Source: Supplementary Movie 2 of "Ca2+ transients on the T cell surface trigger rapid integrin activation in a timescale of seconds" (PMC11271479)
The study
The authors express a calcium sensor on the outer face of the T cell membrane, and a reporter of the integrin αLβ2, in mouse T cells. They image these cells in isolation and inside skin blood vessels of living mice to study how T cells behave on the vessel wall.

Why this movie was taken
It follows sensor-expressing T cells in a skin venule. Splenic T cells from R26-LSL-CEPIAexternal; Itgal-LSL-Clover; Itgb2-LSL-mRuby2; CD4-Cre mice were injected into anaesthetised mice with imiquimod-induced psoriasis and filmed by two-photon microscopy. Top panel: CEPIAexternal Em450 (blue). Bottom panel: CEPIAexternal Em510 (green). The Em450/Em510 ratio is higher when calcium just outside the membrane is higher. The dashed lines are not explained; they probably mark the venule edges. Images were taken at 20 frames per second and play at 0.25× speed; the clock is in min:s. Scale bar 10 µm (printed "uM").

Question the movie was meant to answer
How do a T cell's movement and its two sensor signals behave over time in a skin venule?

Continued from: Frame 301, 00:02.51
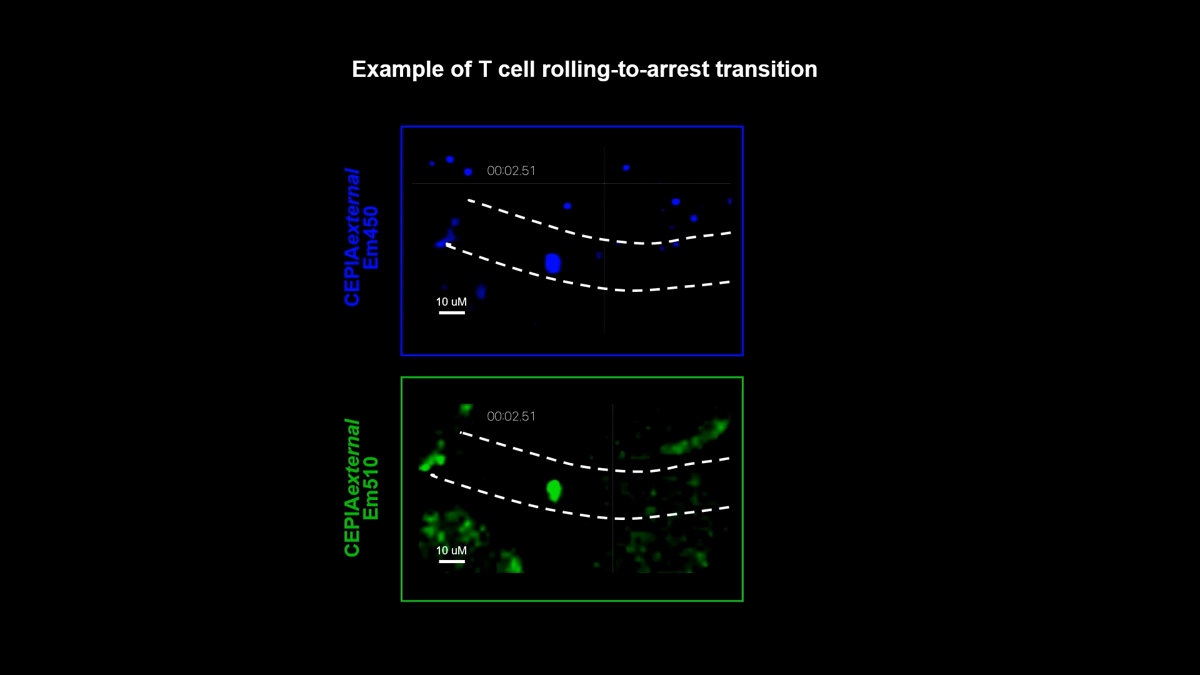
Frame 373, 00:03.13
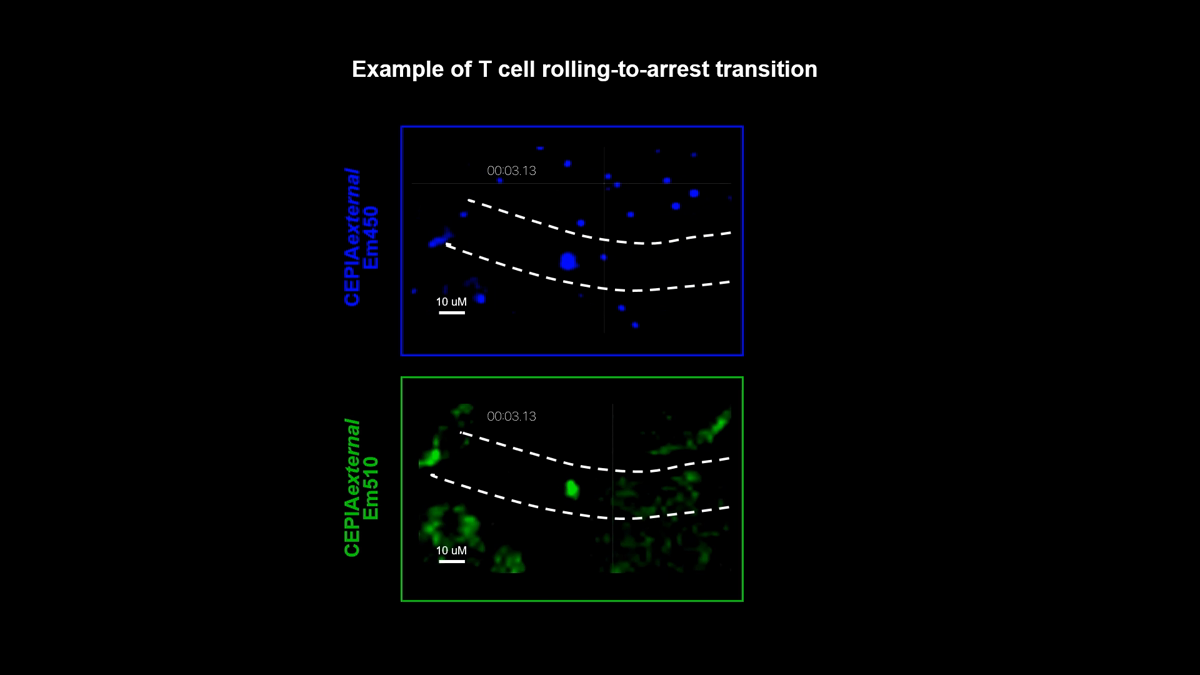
The T cell has not arrested: its slow creep turns back into downstream rolling. It covers about 6-7 µm along the venule in 0.62 s, averaging roughly 10 µm/s. It creeps at about 6 µm/s until about 2.7 s, then quickens to about 15 µm/s. Both emissions agree, and the tissue patches outside the walls show no matching downstream shift, so the movement is the cell's own.

The new travel is slower and smoother than the surges before 1.2 s, as if bonds are replaced almost as fast as they break. Selectin tethers plus short-lived LFA-1-ICAM-1 bonds could do this. The recent jolt may have loosened some bonds, or local flow may have risen, but neither is shown.

The cell's Em510 signal falls through this interval, averaging about a third below its level during the early fast rolling, while Em450 does not fall. Tissue Em510 stays roughly level, so loss of focus or detector sensitivity does not easily explain it. The apparent Em450/Em510 ratio therefore rises, which would fit more calcium at the cell surface as its grip loosens. Display saturation and possible Clover signal prevent a calibrated reading.

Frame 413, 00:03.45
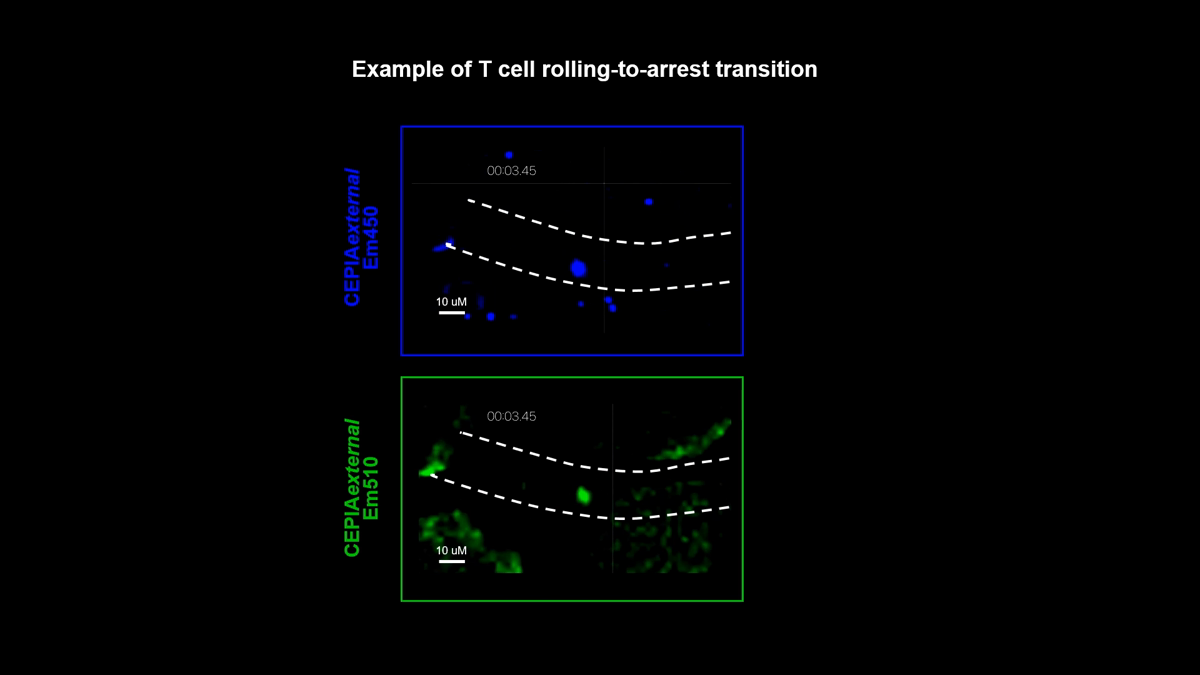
The T cell keeps rolling on the venule wall at a steady, moderate pace, with no sign of arrest. It travels about 4-5 µm along the vessel in 0.32 s, or about 3.5-4 µm once tissue drift is allowed for, roughly 11-13 µm/s. Both emissions show the cell advancing without a clear stop or surge, so new bonds probably form about as fast as old ones break. That fits selectin tethers, perhaps helped by brief LFA-1-ICAM-1 contacts, but not a firm LFA-1 hold. The cell's shift of about 2 µm toward one wall matches a similar movement of the tissue outside, so it is not migration.

The cell's Em510 signal stays at its weakest since it first appeared, about a third below the early rolling level, while Em450 remains close to its earlier strength. Some tissue patches dim briefly near 3.27 s, as if detection dipped in that frame, but they recover and the cell's Em510 does not. The low Em510 is therefore the cell's own. It fits a higher surface-calcium ratio during renewed rolling, though fast rolling before 1.2 s came with a low ratio, so speed alone does not set it.

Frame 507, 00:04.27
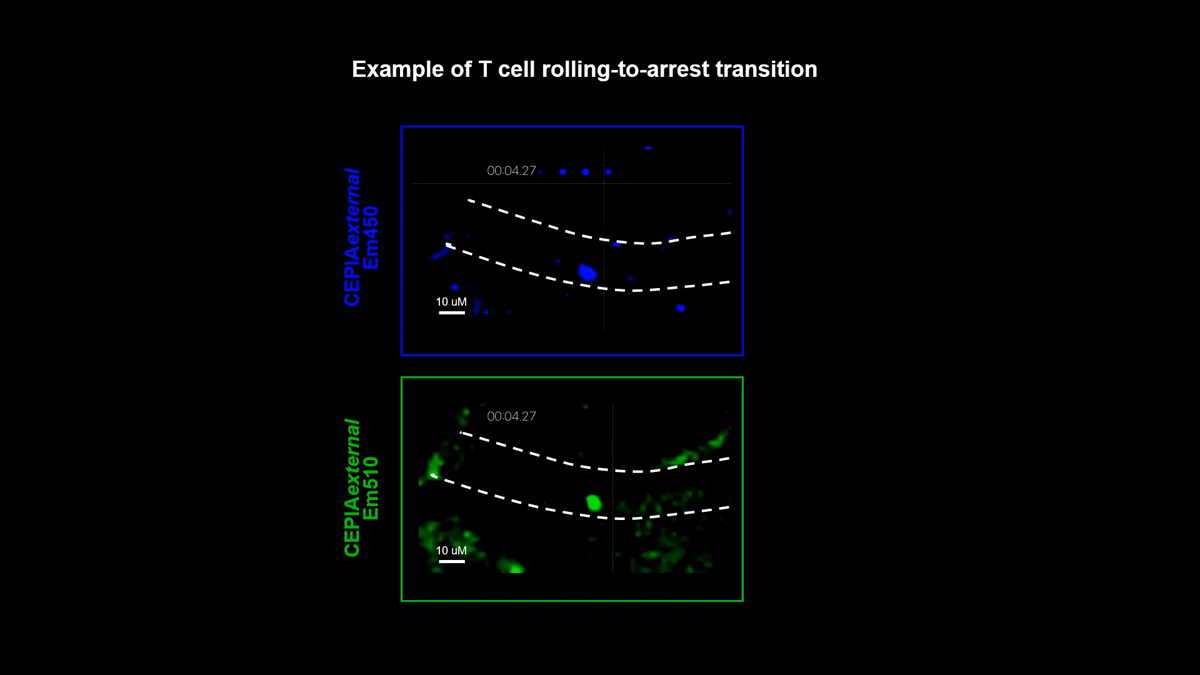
The T cell has braked again, from steady rolling to a slow creep. It covers about 3.5-4 µm along the venule in 0.82 s, roughly 4-5 µm/s, or little more than a third of its previous pace. Most of the slowing has happened by 3.58 s. The cell then inches along at about 2-3 µm/s until 4.02 s, before slipping forward at about 7-8 µm/s. Both emissions show this order.

More bonds are probably sharing the load, with LFA-1 on ICAM-1 backing up selectin tethers, but the hold still leaks and the cell has not arrested. A similar creep before 2.5 s gave way to renewed rolling, so the approach to arrest looks reversible. Slacker flow could also contribute.

The cell's Em510 signal recovers by roughly a third as it brakes, while Em450 changes little and tissue Em510 fades rather than brightens. The apparent ratio falls, as expected if calcium at the surface drops while the cell slows. One cell cannot show which change drives the other, and Clover could contribute. The cell's outline near 3.86 s and at the end varies within flicker, so it is not spreading.

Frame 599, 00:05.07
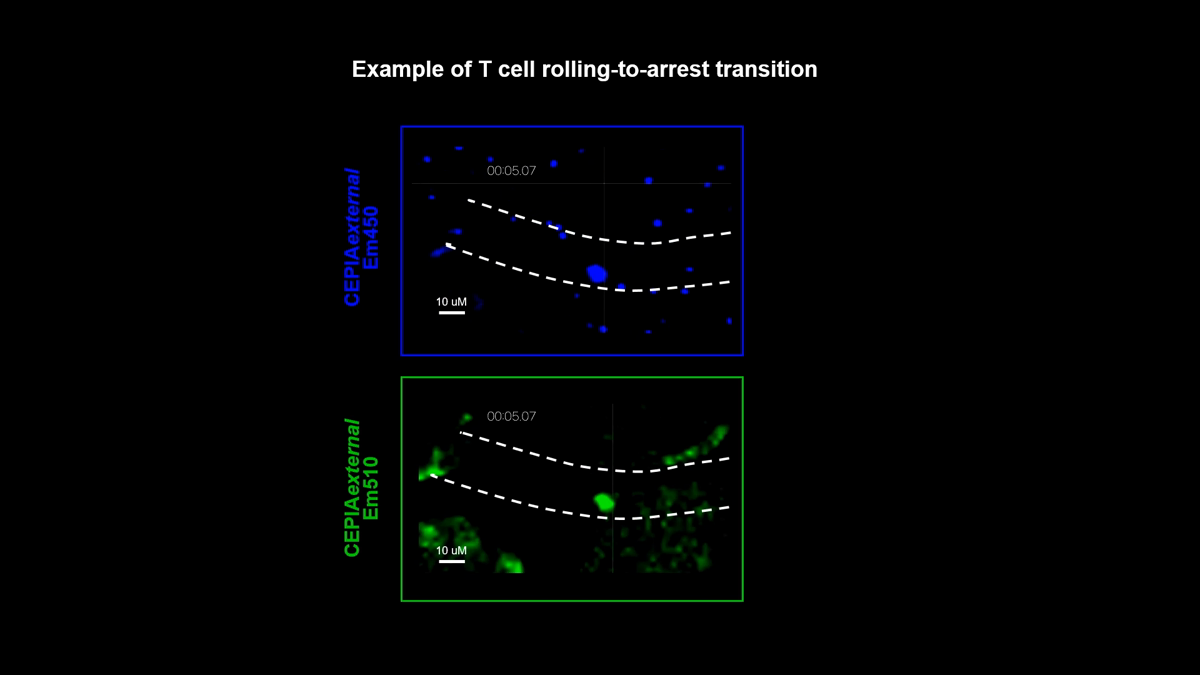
The T cell makes one more slip, then stops: this is the clearest candidate for arrest so far. It advances about 3-4 µm along the venule by 4.51 s, at roughly 12-15 µm/s, then makes no net progress against the outlined vessel for the remaining 0.56 s. Both emissions agree, and any advance relative to the tissue is about 1 µm, within the uncertainty of tissue motion. Unlike the earlier creeps, this hold shows no clear downstream leak.

The abrupt stop suggests that enough strong bonds caught the cell together to withstand flow. In other studies, arrest needs high-affinity integrin, which chemokines can induce through talin-1 and kindlin-3 (PMC3983478); LFA-1 probably contributes in this way here. LFA-1 state is not shown, and slack flow or another temporary hold remains possible, since lasting adhesion is judged over many seconds.

The cell stays compact. Its footprint grows by roughly a sixth in both emissions as both strengthen; brightening enlarges the displayed outline, so spreading is not established. Em510 gains more than Em450, so the apparent ratio continues to ease downward, in the direction of less surface calcium, but only slightly.

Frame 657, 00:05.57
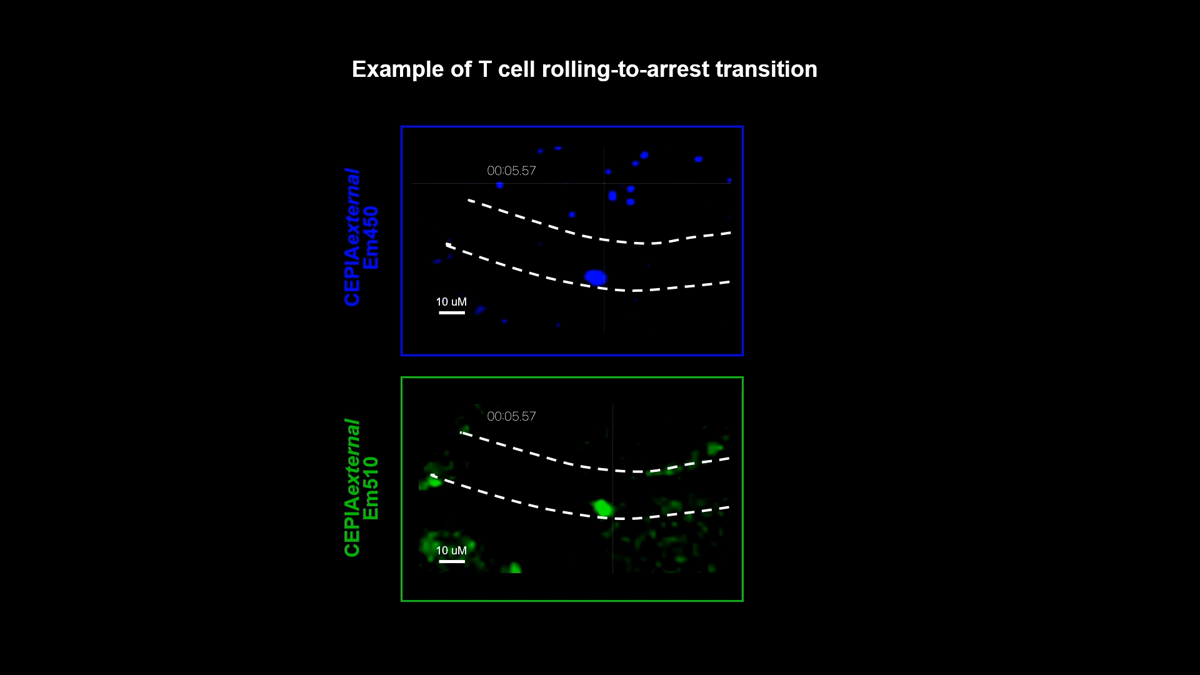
The T cell is still held on the endothelium, now for about 1.06 s since 4.51 s, which makes this its longest stop and strengthens the case for arrest. It makes no measurable downstream progress in either emission, with none of the slow leak seen in the earlier creeps. Enough bonds probably share the load that single ruptures no longer let the cell slip, as expected if high-affinity LFA-1 has bound ICAM-1, although LFA-1 state is not shown and slack flow would look similar.

Late in the interval, after 5.46 s, the cell shifts about 2 µm toward one wall. Tissue outside the vessel moves the same way by about 4 µm, so the cell is probably being carried with the vessel bed by a breath or pulse. Faster rolling followed the 2.45 s jolt, so the coming moments will test this hold.

The cell's slight late flattening accompanies that motion and is not clear spreading. Its Em510 signal now averages the highest level so far and Em450 is strong too, returning the apparent ratio to the low value of the early rolling. That fits low surface calcium during the hold, but the same ratio accompanied fast rolling, so it is not specific to arrest.

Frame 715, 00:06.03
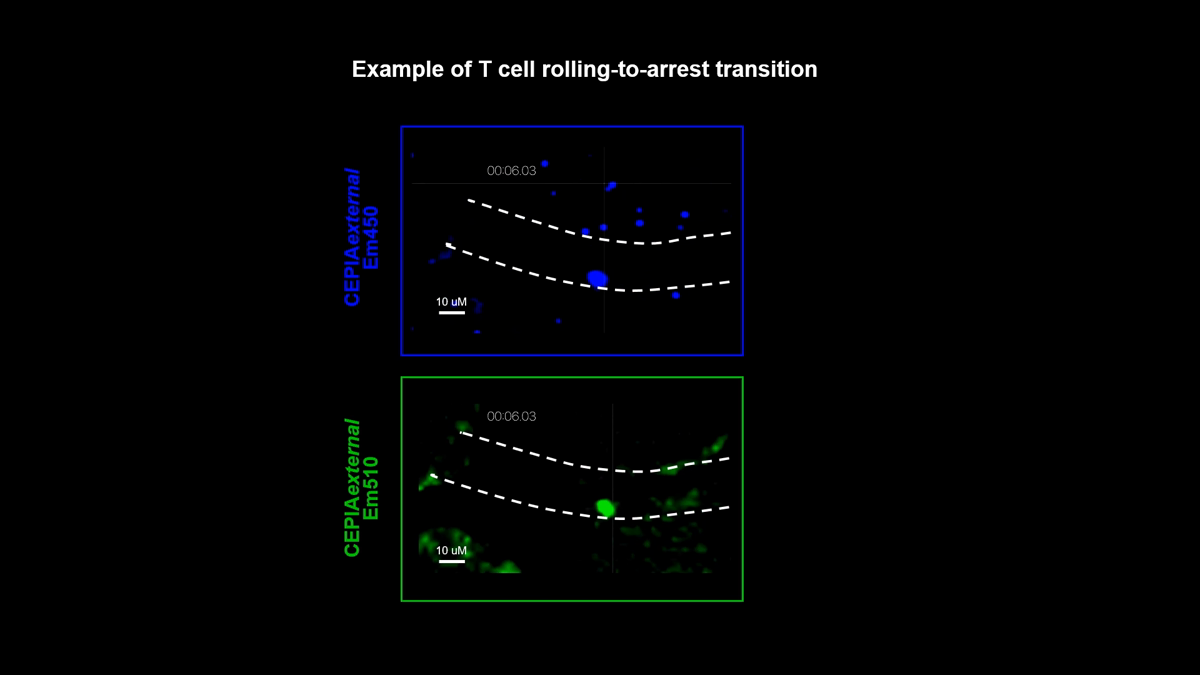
The T cell keeps its hold on the endothelium, now about 1.5 s after its last clear roll, so arrest looks more likely. Both emissions suggest a forward nudge of roughly 0.5-1 µm by 5.65 s, close to measurement error, and then no clear downstream progress for 0.38 s. A small settling of the cell as its bonds take up the load could explain the nudge, but so could the end of the tissue shift.

The earlier creep gave way to faster rolling within about 0.3 s of the 2.45 s jolt, whereas this hold persists after a smaller disturbance. Bonds are probably now more numerous or longer-lived, as expected if high-affinity LFA-1 has clustered on ICAM-1, though LFA-1 is not shown and slack flow remains possible.

The cell stays compact, and the brief Em450 tail at 5.80 s has no Em510 match, so it is probably noise rather than a protrusion. Both emissions remain strong and level, so the apparent ratio keeps its low value with no further readable change in surface calcium.

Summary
A T cell rolls along inflamed skin endothelium on adhesive bonds, probably selectin-mediated, and stops once enough bonds hold it against flow, probably with LFA-1 gripping ICAM-1. It travels nearly 50 µm before stopping. It starts slowly, then until about 1.2 s rolls fast and jerkily, averaging 25-28 µm/s with brief surges and pauses. From about 1.4 s it creeps at about 4-7 µm/s once tissue drift is removed. A tissue jolt and recoil at 2.45-2.51 s, probably a breath or heartbeat, carry the cell with the vessel bed. It speeds up again from about 2.7 s, to roughly 11-15 µm/s, then creeps from about 3.58 s. After one last slip it stops at 4.51 s and holds for about 1.5 s, with at most about 1 µm of uncertain drift. It never clearly spreads or crawls. Tissue outside drifts about 15 µm across the vessel and accounts for most sideways movement, so overlap with the fixed dashed lines does not show wall contact.

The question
The movie answers this partly. Movement is clear: rolling (0.34-1.20 s), creep (1.43-2.51 s), renewed rolling (about 2.7-3.45 s), a second creep (3.58-4.27 s), a slip, and a stop from 4.51 to 6.03 s that fits arrest but is too brief to prove lasting adhesion. The two sensor signals differ. Em450 is visible from the start and strengthens modestly, mostly after 4.3 s. Em510 is almost absent at first, rises sharply by 0.41 s, holds to about 2 s, falls by about a third by 3.4 s, then recovers to its highest level during the stop. Tissue Em510 does not follow, so focus or detection does not easily explain this. The apparent Em450/Em510 ratio is thus high at the start, low in fast rolling, higher during renewed rolling and low again at arrest. The authors describe Em510 as increasing gradually until arrest; the net rise agrees, but the mid-movie dip interrupts it. Lower surface calcium at the stop than just before it is plausible. However, fast rolling had a similarly low ratio, both displays are saturated, Clover may add to Em510 and no ratio image is given. LFA-1 state is not shown.

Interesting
1. Slowing is reversible. Two slow phases, at about 1.4-2.5 and 3.6-4.3 s, give way to faster movement before the longer stop. LFA-1 may sample short-lived bonds before a stable set forms. The pattern is clear in this one cell; the mechanism is a guess. Track many cells with LFA-1 or selectin blockade while measuring local flow.

2. Em510 falls as the cell leaves its first creep and recovers as it brakes for the last time, while Em450 does not fall. In simulations, calcium replacing magnesium in LFA-1's ligand-binding domain weakens ICAM-1 binding (PMC5811549), so calcium leaving the surface could strengthen the grip. The Em510 change is well above flicker; its meaning is uncertain. Measure the raw ratio with an unsaturated display in cells without Clover, and in cells with a calcium-insensitive sensor.

3. The final stop is abrupt and follows a slip of about 3 µm. The cell may have reached an endothelial patch rich in ICAM-1 or chemokine, or enough bonds may have formed by chance. Confidence is low. Label both molecules, and test whether successive T cells stop at the same sites.

